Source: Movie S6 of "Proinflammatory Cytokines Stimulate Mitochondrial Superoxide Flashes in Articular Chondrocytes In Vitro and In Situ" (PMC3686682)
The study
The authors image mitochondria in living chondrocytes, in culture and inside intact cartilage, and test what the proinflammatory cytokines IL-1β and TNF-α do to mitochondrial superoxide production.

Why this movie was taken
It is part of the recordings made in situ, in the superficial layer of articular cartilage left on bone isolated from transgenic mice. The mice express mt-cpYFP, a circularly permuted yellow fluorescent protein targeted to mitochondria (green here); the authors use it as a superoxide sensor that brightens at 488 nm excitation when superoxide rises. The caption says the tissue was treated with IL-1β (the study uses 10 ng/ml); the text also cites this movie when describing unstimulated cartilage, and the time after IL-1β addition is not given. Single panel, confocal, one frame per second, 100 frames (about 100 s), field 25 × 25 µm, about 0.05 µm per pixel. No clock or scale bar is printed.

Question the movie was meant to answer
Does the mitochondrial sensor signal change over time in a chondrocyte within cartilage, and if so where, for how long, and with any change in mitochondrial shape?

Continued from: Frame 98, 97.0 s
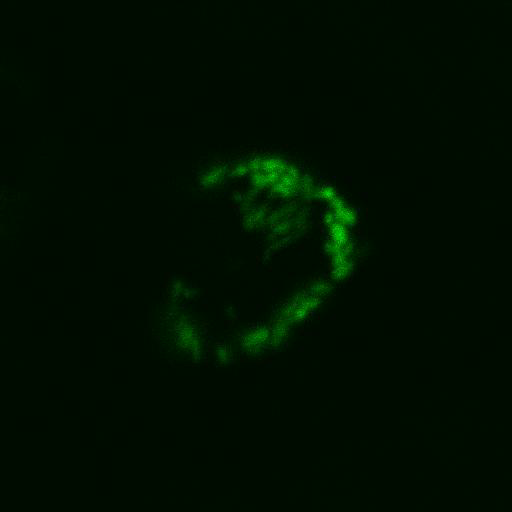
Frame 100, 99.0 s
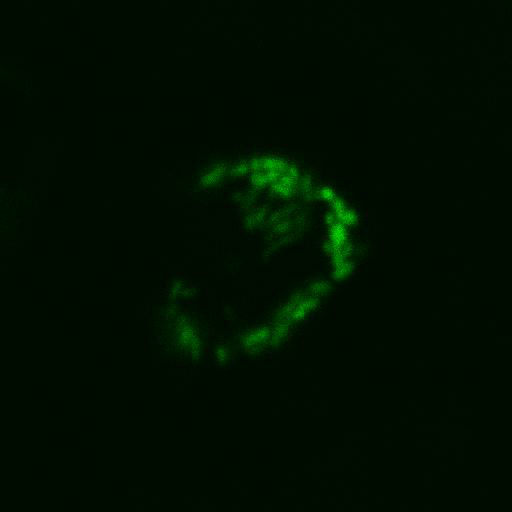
The third mitochondrion is still partly raised as the recording ends. The short oval body in the peripheral shell stays at about 1.3 times its earlier mt-cpYFP signal at 98 and 99 seconds, within flicker of the level it has held since 94 seconds, and has not separated back into two grains. Without a seen return to baseline, this flash remains probable, after about eleven seconds, with superoxide removal or proton balance perhaps only partly caught up.

The innermost rod is now fainter than before its flash, probably through a slight change of focus, so its late level says little about its matrix. Over the whole recording, this chondrocyte shows one clear flash with about eleven seconds above half-maximum, a slow tail and a shortening that reversed; a smaller, probable flash in the oblique rod as the first faded; and one probable flash in the shell cut off by the end. A weaker rise in the brightest stretch around 30 seconds stays unassigned. Such bursts appear local and infrequent in this section, and whether IL-1β drives them needs untreated cells for comparison.

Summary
This superficial-zone chondrocyte keeps its mitochondria in a broken shell inside the cell edge, with an inner cluster reaching inward. Electrons leaking from their respiratory chains form superoxide, which dismutation removes. The mt-cpYFP sensor reads the matrix balance, but matrix pH affects it too.

For about 45 seconds no clear flash occurs. The cell dims by about 12%, and the brightest stretch of the shell rises by about 15% near 30 seconds and falls back, too little to call a flash. At 45 to 46 seconds the innermost rod of the inner cluster began a flash. It reached nearly three times its resting signal at 52–55 seconds, fell quickly after 56 seconds and faded slowly to about 70 seconds. It shortened by about 0.4 µm by 58 seconds and lengthened again after 65 seconds. As it faded, an oblique rod about 2 µm away rose by about half between 55 and 58 seconds and recovered by about 75 seconds, and nearby grains stayed bright longer. Between 87 and 89 seconds, two adjoining grains in the distant peripheral shell brightened together by about half, then fell to about 1.3 times their earlier level by 94 seconds and held there. Transient surges in electron leak, matrix pH or both probably drove these local events.

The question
Yes, the sensor signal changes, locally and transiently. One inner mitochondrion flashed, with about eleven seconds above half-maximum and a tail to about 70 seconds: it is dim at 28 seconds, bright and compact at 54, and dim and extended at 76. The oblique rod's probable flash lasted about fourteen seconds above half-maximum. The shell's probable flash began at 87–88 seconds and is still partly raised at 99, so its duration is at least eleven seconds. The first rod shortens and re-extends, and the shell body also draws in, though tilt is not excluded; lasting swelling or fragmentation is not seen. Small changes of focus limit what can be read from weaker changes. The movie cannot separate superoxide from pH, or show any IL-1β effect.

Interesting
1. The oblique rod brightened just as the first flash faded. The two may influence each other, or the timing may be chance. In other cells, pH flashes can spread between contiguous mitochondria without exchange of matrix protein [PMC3981180], and in neurons such events occur in clusters [PMC4802380]. My confidence in a link is low, because this is one pair and the rods do not visibly touch. Volumetric imaging of many events would test whether neighbours flash together more often than expected.

2. The first rod shortened during its flash and re-extended afterwards, its shape recovering later than its signal. In neurons, redox transients go along with shortening and re-elongation of the mitochondrion [PMC4802380]. I am fairly confident of the outline change, less so of its cause. Imaging an inert matrix marker in three dimensions would separate contraction from tilt.

3. The two shell grains brightened together as one short body. They may share a continuous matrix, so the flash would reveal a connection hidden at rest. My confidence is low, because a brighter signal can fill a gap optically. Super-resolution imaging or correlative electron microscopy of a flashing site would test this.

